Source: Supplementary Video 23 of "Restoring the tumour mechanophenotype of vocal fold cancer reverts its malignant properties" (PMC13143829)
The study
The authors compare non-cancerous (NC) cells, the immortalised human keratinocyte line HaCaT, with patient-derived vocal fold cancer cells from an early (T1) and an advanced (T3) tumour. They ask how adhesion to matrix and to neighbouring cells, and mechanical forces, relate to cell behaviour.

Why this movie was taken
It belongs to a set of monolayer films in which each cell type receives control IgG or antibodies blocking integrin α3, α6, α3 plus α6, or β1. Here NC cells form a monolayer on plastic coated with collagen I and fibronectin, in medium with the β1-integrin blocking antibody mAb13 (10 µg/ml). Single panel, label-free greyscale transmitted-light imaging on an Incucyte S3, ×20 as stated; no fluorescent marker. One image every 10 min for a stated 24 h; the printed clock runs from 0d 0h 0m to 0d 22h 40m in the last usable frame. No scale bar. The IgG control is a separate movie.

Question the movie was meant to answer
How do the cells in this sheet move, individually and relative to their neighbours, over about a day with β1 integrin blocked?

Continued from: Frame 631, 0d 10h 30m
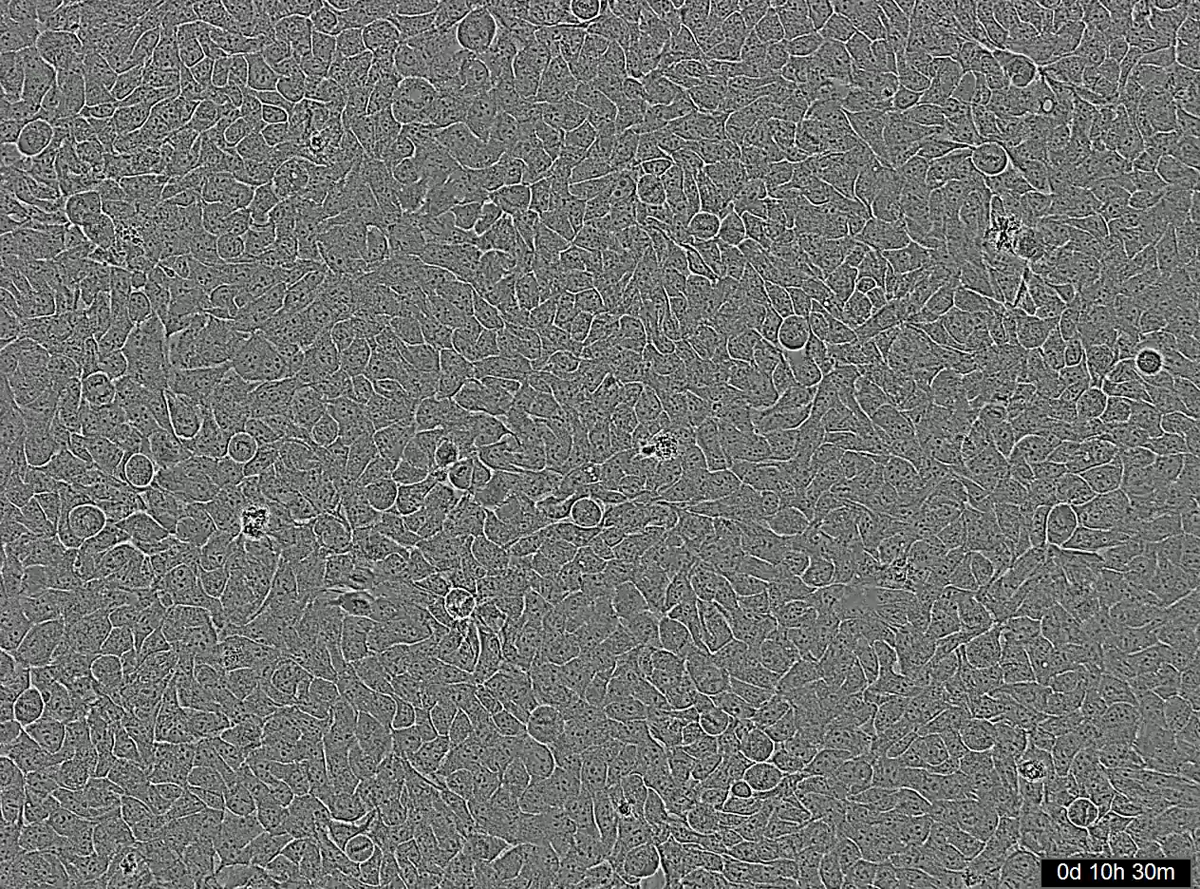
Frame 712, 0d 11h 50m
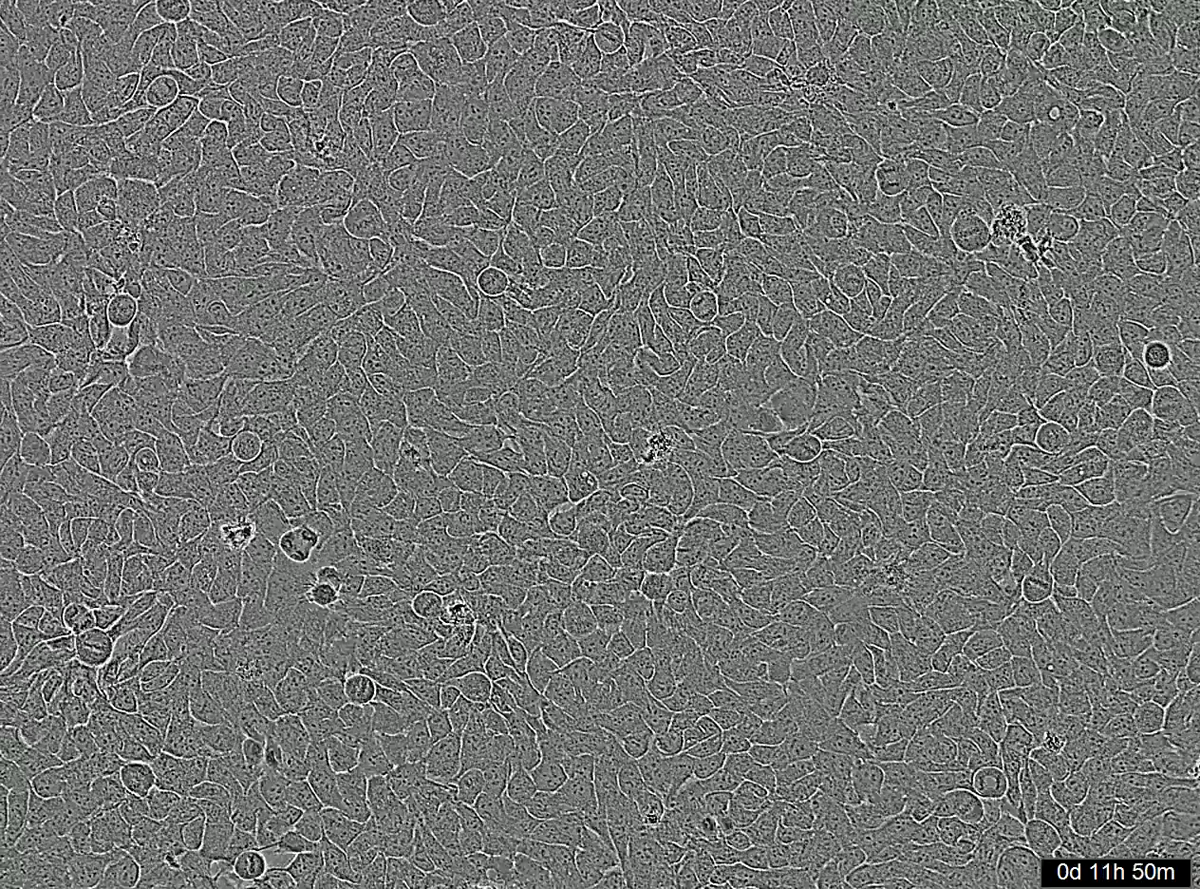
The sheet makes another large mitotic gap, and one of the divisions in it is abnormal. Below the left-of-centre dead cluster, cells are still flat at 11h 0m, but by 11h 20m several neighbours have rounded around a thin, smooth patch. The leftmost becomes two dark daughters by 11h 30m and blends in by 11h 50m. The uppermost holds a three-armed, Y-shaped chromosome plate from 11h 20m to 11h 40m and shows what look like three separated chromosome masses at 11h 50m, as expected of a tripolar spindle. In cancer cells with extra centrosomes, such divisions give daughters with compromised viability (PMC6422193). Its cause here is unknown. Another site holds a small dark pair with spiky edges, probably daughters attached by retraction fibres, although blebbing in early death is possible.

Nearby, large rounded cells gather toward the left edge, where thin neighbours radiate from them by 11h 50m and one holds a metaphase plate. These stretched shapes suggest that junctions still transmit pull in mAb13. The round outline at the cluster below left of centre flattens by 10h 50m while its debris stays, so a living cell had rounded beneath it.

The refractile cell near the right edge has now been round for at least four and a half hours, far longer than the completed divisions, so mitotic arrest, death or poor attachment is more likely. Cells across the field shift by only about a fifth of a cell diameter, with no sheet-wide flow.

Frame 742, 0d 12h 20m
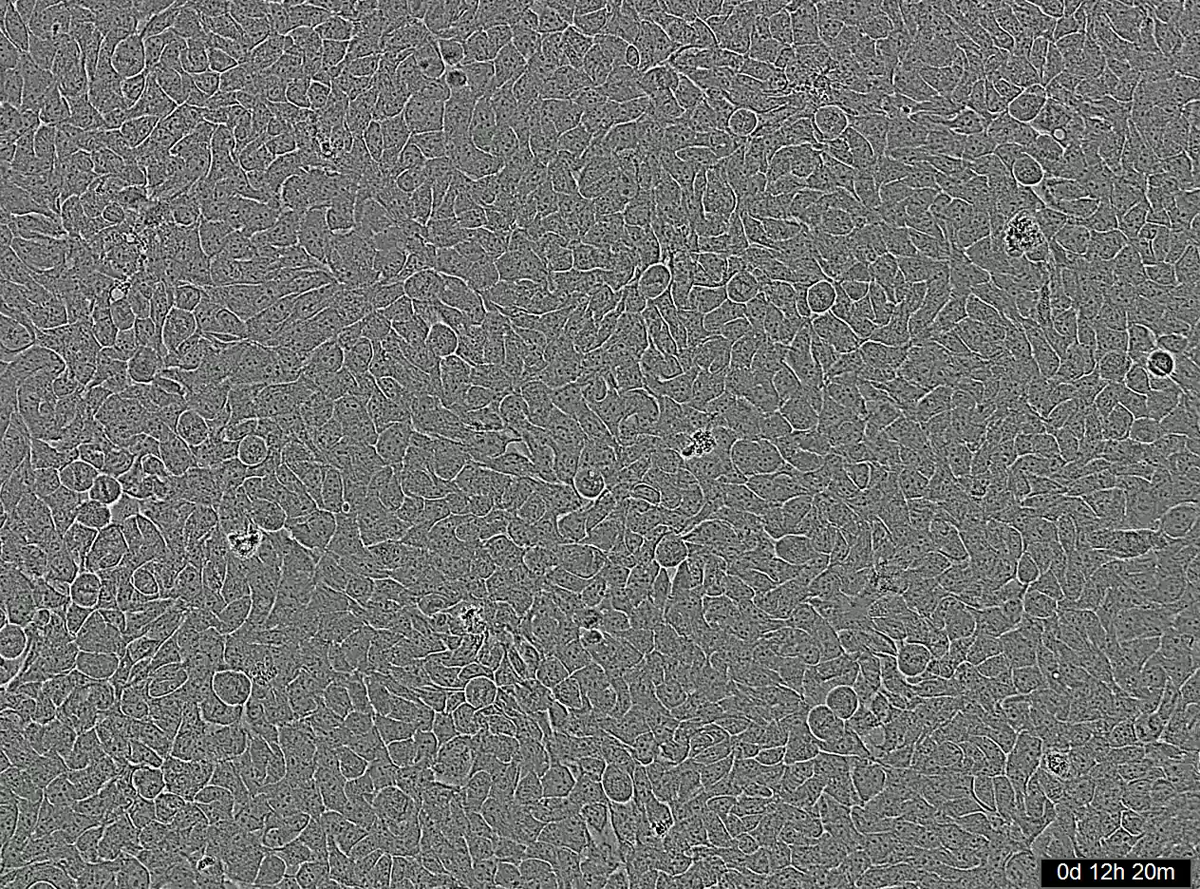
The sheet closes this large mitotic gap within half an hour, through daughters respreading. Below the left-of-centre dead cluster, both compact dark bodies are gone by 12h 0m, replaced by thin, angular cell edges over a smooth patch. The products of the tripolar division spread as well. Only a small wedge remains at 12h 10m, and textured cells cover the site by 12h 20m. The spiky pair was therefore probably daughters spreading back along retraction fibres, not a blebbing cell. Adhesion that persists in mAb13, or pull from neighbours, is enough for this.

Toward the left edge, the metaphase cell keeps its plate at 12h 0m, divides at about 12h 10m and blends in by 12h 20m. Its radiating neighbours become less stretched, as expected if its rounding had been pulling on them. Just above, several cells are newly rounded around a small bright-edged space, so the cycle restarts nearby.

The refractile cell near the right edge still has not divided. The central dead cluster jerks rightward by about a cell diameter while the cells across the field move about a tenth of that, so it is slipping over the sheet.

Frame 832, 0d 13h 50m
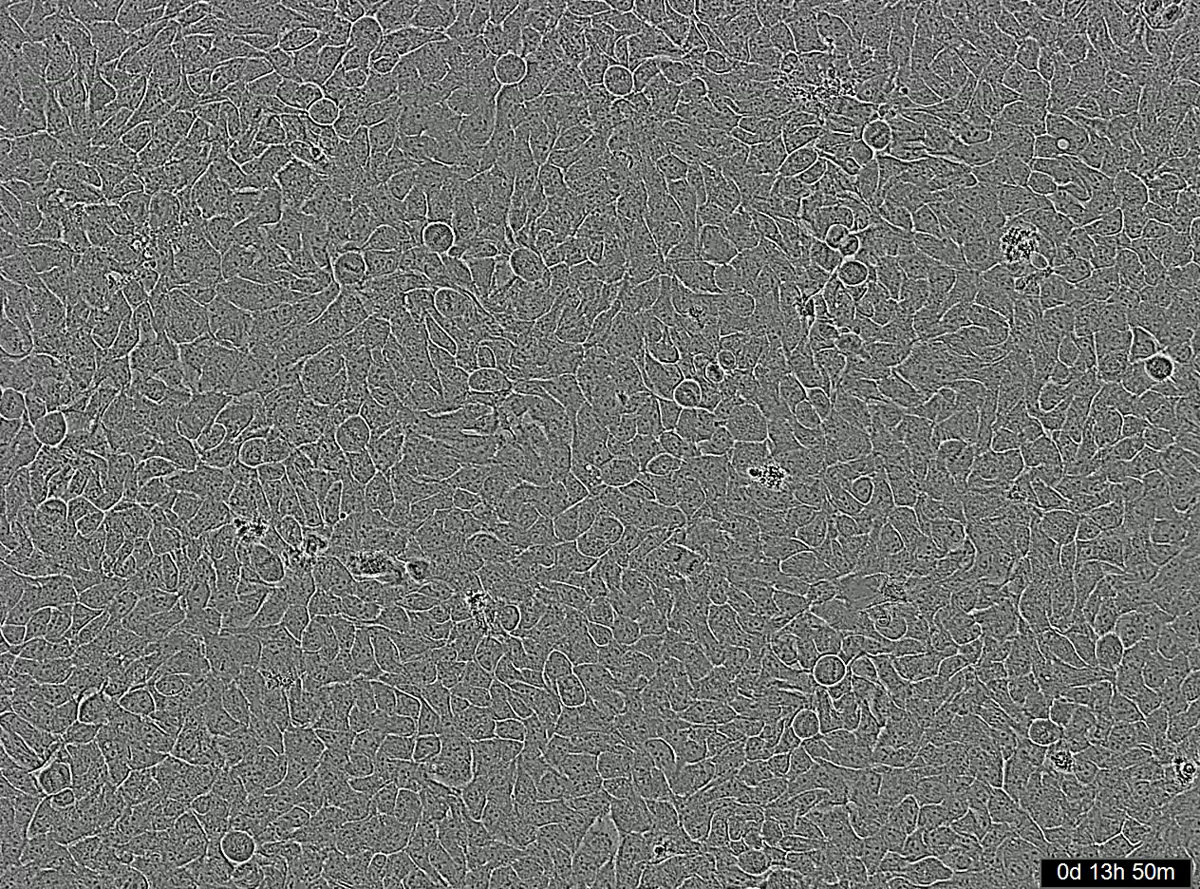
Cell loss now follows an abnormal division while normal divisions continue around it. Beside the left-of-centre dead cluster, at the site where the tripolar mitosis took place, dark granular material appears by 12h 30m and becomes a second cluster by 12h 50m. Death of its daughters, about 40 min after separation, is a plausible reading, since chromosome loss is likely in a three-way division. A third, elongated granular body grows farther right from a faint patch already there at 13h 10m and darkens by 13h 50m; local death or gathered debris could explain it. The sheet stays closed around them, so neighbours probably cover the losses.

Below them, a broad, flat cell at 13h 0m is round by 13h 10m, two dark daughters at 13h 30m and blended in by 13h 50m. Respreading speed varies: a cell near the right edge forms two round daughters by 12h 50m that stay dark through 13h 20m before flattening. The bright-edged mitotic gap toward the left edge closes by about 13h 0m.

The central dead cluster moves nearly two cell diameters while the cells around it stay almost in place, so it is sliding and does not report sheet flow. The refractile round cell remains undivided.

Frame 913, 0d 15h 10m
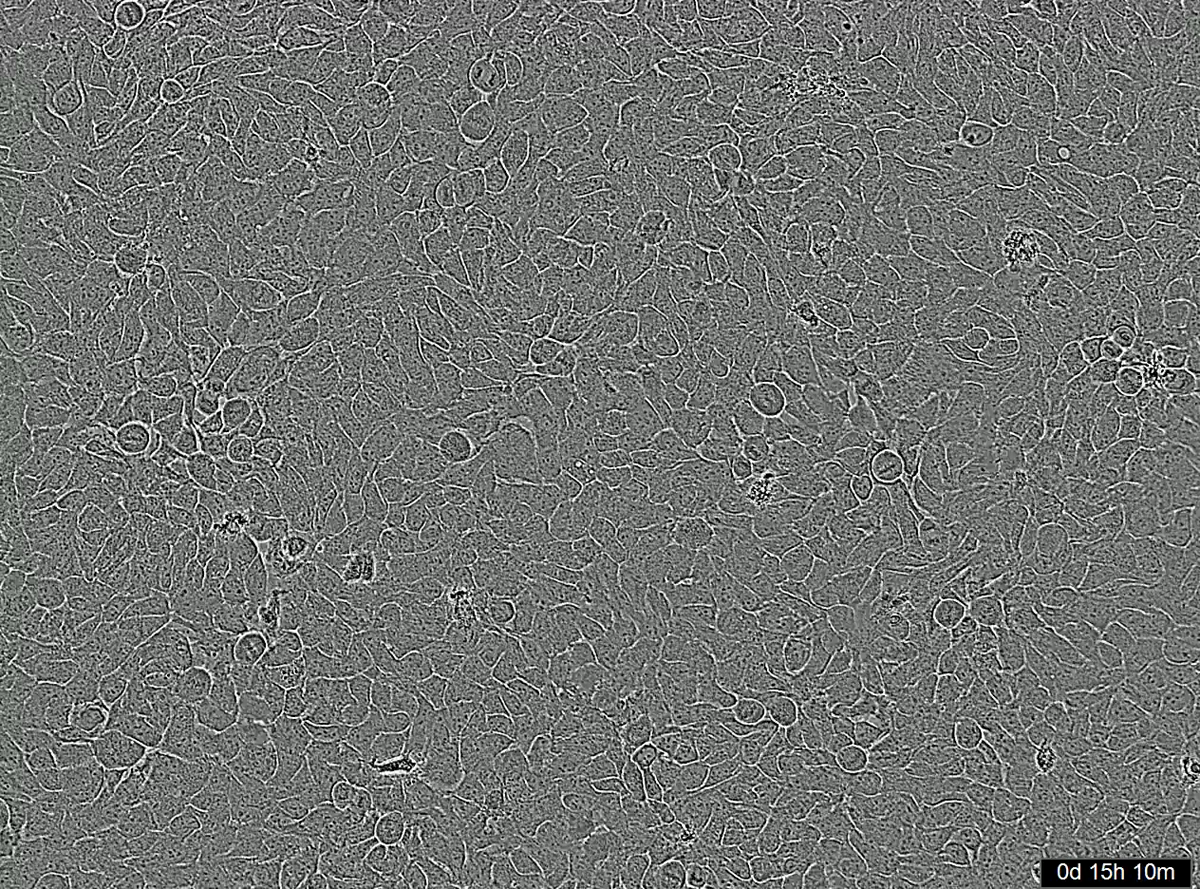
The refractile cell near the right edge has now reached its fate: it dies in place after at least seven hours of rounding without visible division. It is still smooth and round at 14h 20m, becomes a granular cluster by 14h 30m, and is fragmented by 15h 10m. Death during a stalled mitosis fits its long rounding and the plate-like bar seen inside it, though poor attachment could have come first. Several neighbours round up beside it at about the same time. They could be mitotic or contracting around the dying cell to extrude it.

Elsewhere the sheet keeps renewing itself. The rounded group left of the upper-right dead cluster largely flattens by 14h 30m. Below that cluster, a round cell becomes two daughters by 14h 30m that blend in by 14h 50m. Farther below, several cells round together and thin neighbours stretch toward them; one shows a metaphase plate from 14h 50m to 15h 10m, so mitotic contraction probably still pulls through junctions in mAb13.

The two newer left-of-centre dead bodies compact, and an elongated granular body appears below them from 14h 20m. Cells across the field move only slightly, giving no sign of sheet-wide flow.

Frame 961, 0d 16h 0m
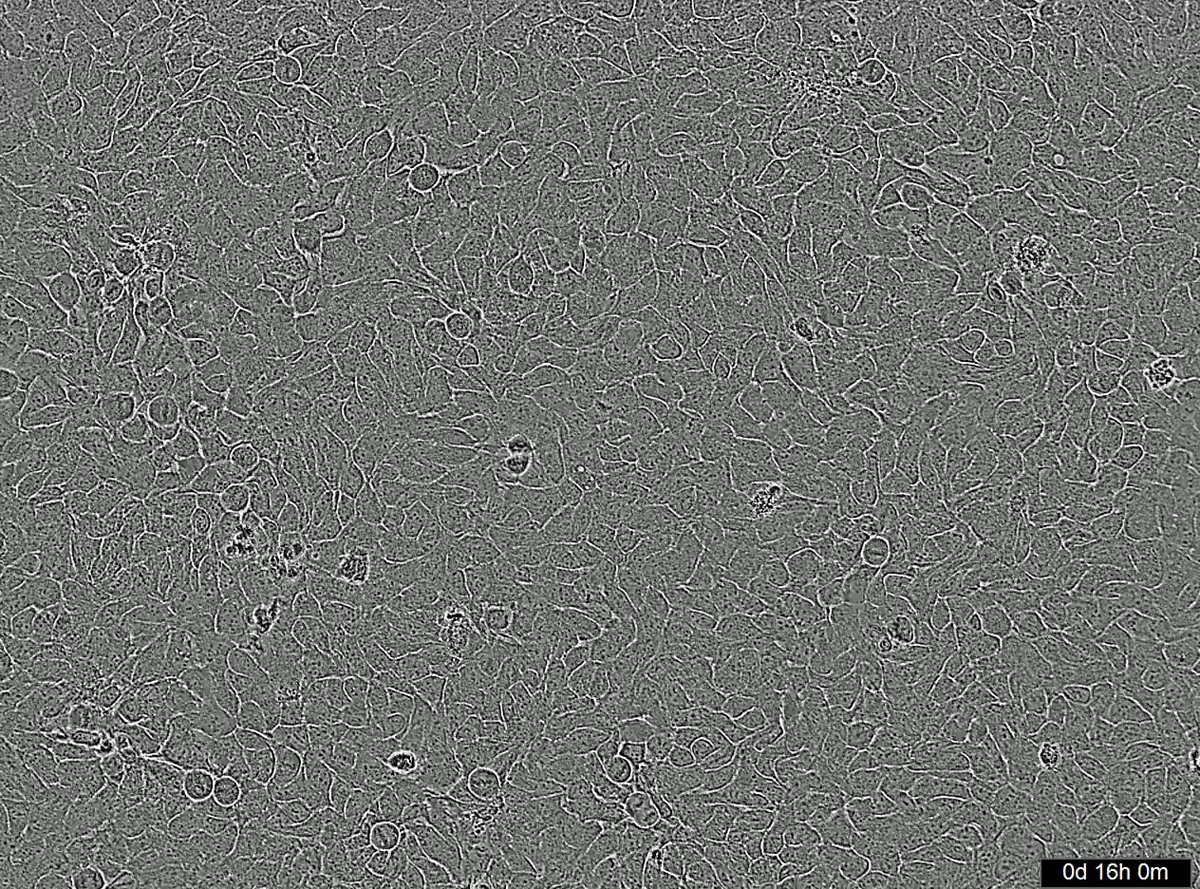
The sheet again cycles through rounding and respreading, and the dying cell near the right edge now seems to be clearing. Its remains have compacted into a bright-rimmed cluster and most of the rounded neighbours beside it have flattened, so extrusion is plausible, though those neighbours could simply have finished mitosis.

Left of the central dead cluster, one round cell is joined by a second at 15h 30m. The first becomes flat, elongated profiles by 15h 40m, as respreading daughters would. The second shows a chromosome plate at 15h 40m and becomes two dark bodies at 16h 0m, which are therefore daughters. The smooth patch there is covered.

In the lower left, a large round cell holds taut, radiating neighbours until 15h 50m, then is replaced within 10 min by narrow pieces side by side, most likely an abrupt division. The pull on neighbours suggests that junctions still carry tension in mAb13; other work reports that integrins strengthen mitotic cells' adhesion to adjacent cells (PMC10104879), so this link may be only partly blocked.

In the upper left, and again among the rounded cells left of centre, single cells stay round without dividing. Cells everywhere move about a tenth of a cell diameter, again without sheet-wide flow.

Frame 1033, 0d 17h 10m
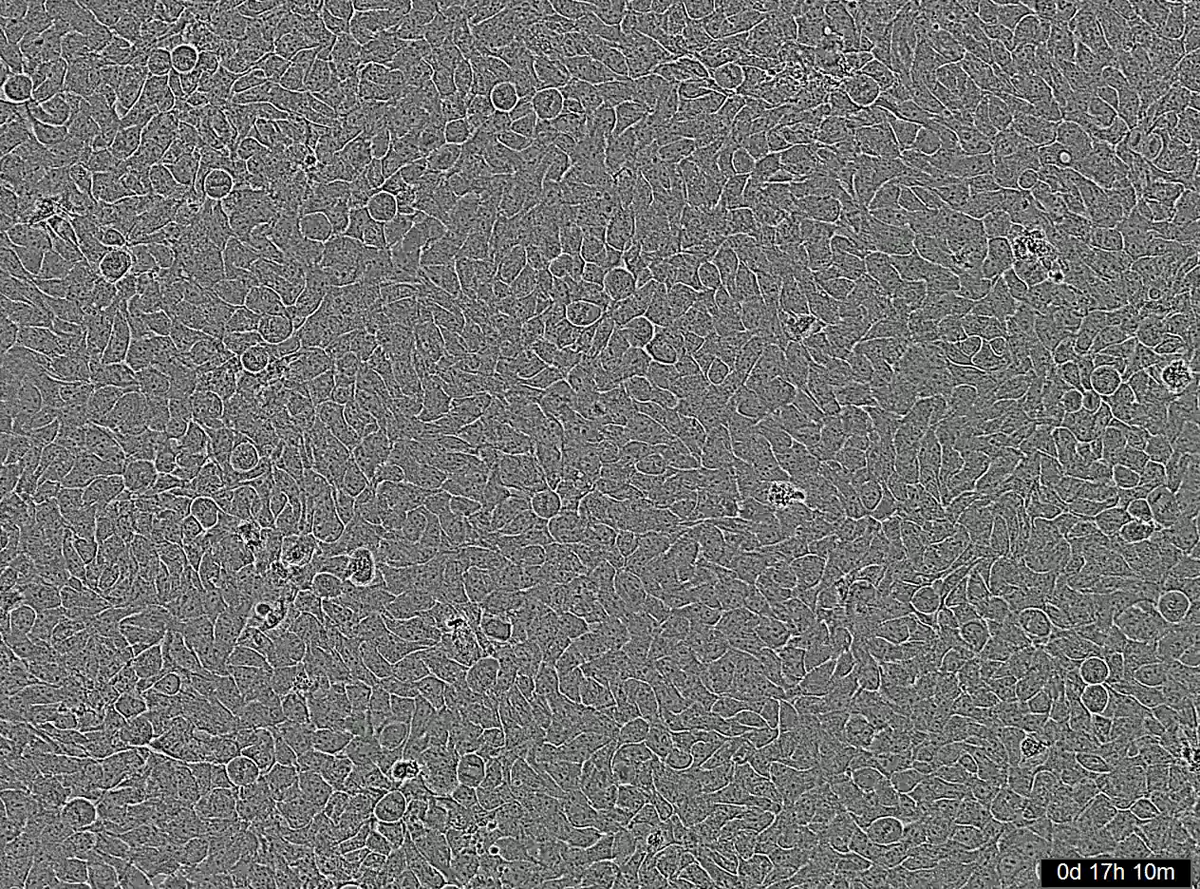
The sheet passes through a closely spaced run of divisions and recovers its coverage after each. Left of centre, two adjacent metaphase cells lose their rounded shapes one after the other. The second becomes two small dark daughters at 16h 30m and is flat by 16h 40m. Above them, a stretched cell rounds up by about 16h 10m, is two small bodies by 16h 40m and has blended in by 17h 0m, placing rounding, division and respreading within about an hour in mAb13.

The dark daughters left of the central dead cluster flatten by 16h 10m. The lower-left pieces likewise leave no compact dead body, which favours division.

Two cells do not follow this course. Most of the rounded group at the upper left settles, but one round cell persists there, undivided for about two hours, with taut neighbours radiating from it. Left of centre, another has stayed round since about 15h 40m beside granular material. Both may be delayed in mitosis or weakly attached. At the upper left, a faint granular patch becomes denser, from local death or gathered debris. Cells move about a tenth of a cell diameter, again without sheet-wide flow.

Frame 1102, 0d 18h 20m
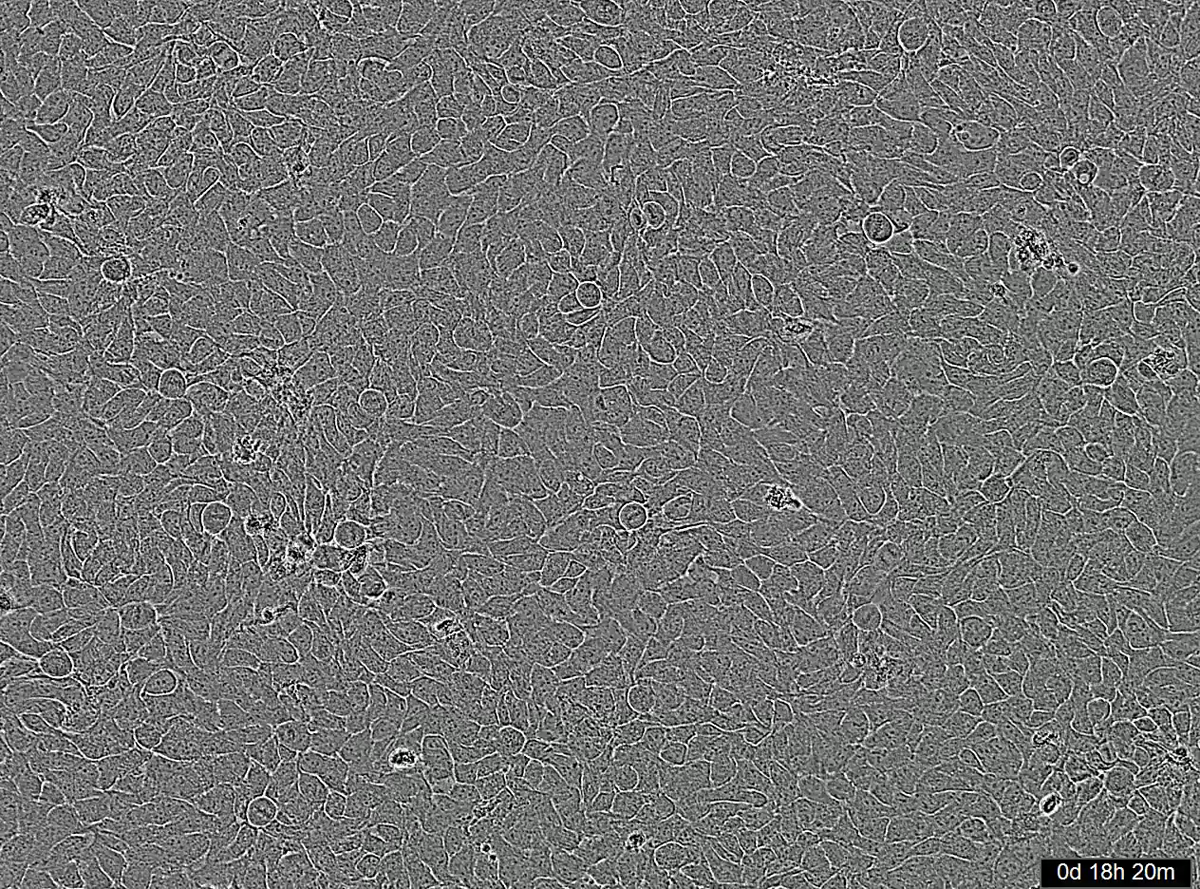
The sheet is losing more cells around the left-of-centre dead bodies, while divisions nearby still finish quickly. Above that group, the cell that has been round since about 15h 40m stays undivided through about 18h 10m and is a granular, fragmented cluster by 18h 20m. As with the refractile cell near the right edge, death follows hours of rounding, perhaps from stalled mitosis. Among the dead bodies, another cell rounds up by about 17h 40m and is dark and granular by 18h 20m. Thin neighbours radiate from this site and several rounded cells crowd it, so tension probably converges here; extrusion is plausible, but mitotic rounding could also pull this way.

Just to the left, a cell rounds by 17h 20m, is a pair at 17h 40m and has blended in by 17h 50m. Below, a rounded group goes through a similar cycle and its site is covered by 18h 20m, so respreading persists in mAb13. The upper-left cell, round for about three hours, remains undivided, and a cell near the right edge is now round too. Across the field cells shift about a tenth of a cell diameter in random directions, so the sheet is nearly stationary.

